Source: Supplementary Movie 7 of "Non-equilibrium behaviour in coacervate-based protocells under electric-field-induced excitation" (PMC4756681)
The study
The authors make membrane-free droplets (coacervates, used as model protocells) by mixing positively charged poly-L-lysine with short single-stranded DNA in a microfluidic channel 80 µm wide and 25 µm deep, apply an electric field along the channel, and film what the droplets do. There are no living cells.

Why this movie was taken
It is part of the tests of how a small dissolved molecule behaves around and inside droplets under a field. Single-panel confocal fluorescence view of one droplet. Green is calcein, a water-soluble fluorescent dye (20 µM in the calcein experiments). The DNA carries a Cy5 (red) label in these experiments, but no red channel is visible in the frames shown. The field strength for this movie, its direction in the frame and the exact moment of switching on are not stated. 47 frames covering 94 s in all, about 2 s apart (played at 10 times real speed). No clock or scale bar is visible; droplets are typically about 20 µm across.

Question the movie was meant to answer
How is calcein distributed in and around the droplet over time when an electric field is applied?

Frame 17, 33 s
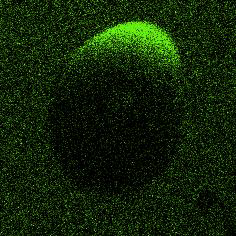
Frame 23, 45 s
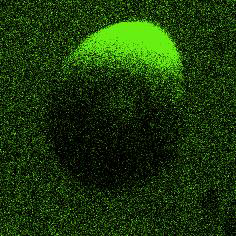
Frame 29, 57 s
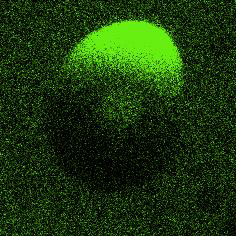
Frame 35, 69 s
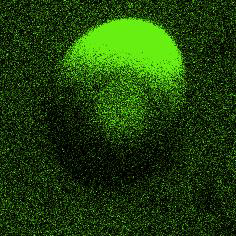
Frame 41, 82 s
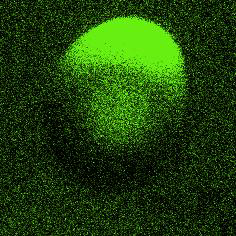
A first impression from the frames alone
A calcein-rich pool opens at the droplet's centre, stays there and outshines the outside solution. Seen: a faint central spot (about 22-29 s) becomes a rounded pool that grows in place to about two-fifths of the droplet's width by 82 s. It stays near the geometric centre instead of moving with the cap, is nearly even along its length, and from about 69 s is brighter than the solution outside. Known from the study's companion movies: polymer-poor vacuoles open near droplet centres at 30-40 V/cm. Inference: a field-made vacuole that also collects a small anion. Trapped dilute phase alone would only match the outside, so the excess is unexplained. It could come from one-way delivery out of the cap, polylysine-rich contents binding dye, or local dequenching. If confirmed, a homogeneous protocell would gain an inner compartment that enriches a solute it normally excludes.

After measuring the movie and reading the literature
Dye-filled water pocket grows inside droplet under field
In the one dye movie available, a rounded pocket opens near the middle of a dye-excluding droplet under a field and becomes about three times as bright as the liquid outside; it is very probably one of the watery vacuoles the paper already describes, but where its extra dye comes from is untested.

Two things could not be tested: whether this pool lacks DNA and polylysine, since the movie has no red channel or sections, and where its extra dye comes from. All claims about the pool rest on one droplet in one movie.

Coacervate droplets of polylysine and DNA shut calcein out at rest. Here a bright cap of dye grows from one end, and a second bright body opens ahead of it near the droplet's middle.

That body is real. Before the field its site is no brighter than the rest of the droplet; by 27-31 s it stands about twelve standard deviations above other places in the same droplet. It is detached from the cap at first, shifts only about 1.4 µm as it grows, and expands from about 1.1 to 4.1 µm in radius by 82 s. It matches the outside at about 49 s, earlier than the reader's 69 s, and reaches three times the concurrent outside, or 1.8 times the starting outside.

A vacuole is the best explanation. Dark vacuoles appear in 4 of 5 separable droplets at 30 V/cm and 6 of 6 at 40 V/cm, against 0 of 4 at 10 V/cm in 20 s. Fig. 4c,d shows three vacuoles in one droplet, bright for calcein, dark for DNA and by eye brighter than outside. Against it, this pool's edge is blurred while the field acts, and the printed mobility implies a field near 10 V/cm, below the stated vacuole threshold.

The source of the excess is open. From 45 s the pool follows the matrix just above it while the left flank stays much darker, as if the advancing front handed dye into the pocket. This is only a correlation: late on, that strip lies next to the pool's own edge, the pool is sometimes the brighter of the two, and glare from the saturated cap could raise both. I put cap supply at about one half.

At about 84 s the outside brightens, growth stops and the cap fades; this looks like switch-off, but the moment is not stated. The pool then loses about a third of its height above its surroundings.

The finding is mostly in print. The text puts calcein in vacuoles and says dye in the droplet exceeds the surroundings, and Fig. 4g-i prints this spot and pool. What is left is its growth, the crossover and an unproved supply route. The times on Fig. 4f-i look like frame numbers, so the last panel is probably from about 90 s. A later paper by the same first author on field-induced circulation and vacuoles could not be read.

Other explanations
1. Out-of-focus light or cap curvature as the whole cause (6%). Against: separate maximum with a darker gap at 25-29 s and at 57 s, round lower edge. As an addition to late brightness it is likely and unmeasured: the dark part of the droplet also rises from 20 to 44 as the outside brightens.
2. Dye on the droplet's upper or lower face (4%). Not testable without sections; Fig. 4c,d makes an internal vacuole more likely.
3. Polylysine-rich contents binding dye (15% as a contributor). The paper infers uncomplexed polylysine and ions in vacuole formation, but reports vacuole polymer signal near background. Untested here.
4. Dequenching or pH (5%). 20 µM calcein is dilute, so relief of self-quenching is unlikely (established knowledge); pH was not measured.
5. Only trapped outside solution (10%). Fits up to about 49 s, then fails: 3.0 times the concurrent and 1.8 times the starting outside, unless glare supplies the difference.
6. Dye front moving faster along the midline (2%). Against: the spot is detached from the cap when first seen.
7. Laser or gain step. Small outside steps at 41 and 84 s exist, but the pool rises about 11-fold relative to its own start.

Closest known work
Nearest: PMC4756681 (source, opened). Same system and same droplet; Fig. 4c,d shows calcein-bright vacuoles under field and h,i show this pool. Left as new: only the measured growth, the crossover at about 50 s and the unproved suggestion of supply from the cap.
PMC10275875 (opened, passages): vacuoles in DNA nanostar droplets grow with radius linear in time (2-32 nm/s) by osmotic pressure of trapped fragments, then pop. Same: internal dilute compartment growing over time. Differs: enzyme-driven, no field, no small dye.
PMC9908939 (opened, passages): biopolymer-poor compartments by arrested phase separation; no field or dye enrichment in the passages read.
PMC12462236 (opened, passages): review of coacervate vesicles and osmotic vacuolisation; no field-driven dye-enriched vacuole in the passages read.
PMC9372540 (opened, passages): coacervate droplets moved by a field; cites Yin et al., Soft Matter 2018, 14, 6514 (field-induced circulation and vacuolization). A title search did not find that paper in PMC, so it was not read; it may contain this result.

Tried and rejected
- Null test at other sites: rules out noise from frame 14; frames 8-13 do not pass. Frame 20 alone does not pass either (5.8, null max 12.8).
- Half-height widths before about 41 s were unstable because of the cap gradient; replaced by a disc fit on the lower half.
- Companion segmentation merged neighbouring droplets; only separable small ones were counted: dark-area maxima 2, 2, 7, 1% at 10 V/cm; 2, 21, 28, 22, 22% at 30; 36-75% at 40, where moving and fusing droplets inflate the values. 50 V/cm was judged by eye.
- A pool 2 µm across would be hard to detect in these movies, so 20 s at 10 V/cm does not exclude slow vacuoles.
- Earlier claims that the pool "loses only a sixth" after 84 s and "keeps most of its dye" were dropped: background-corrected loss is about a third.
- Not run: a glare model of the cap (the cap is saturated, so its true brightness is unknown).
- Fig. 4c could only be compared by eye (figures not in the sandbox).
- Searches found nothing closer than the source.

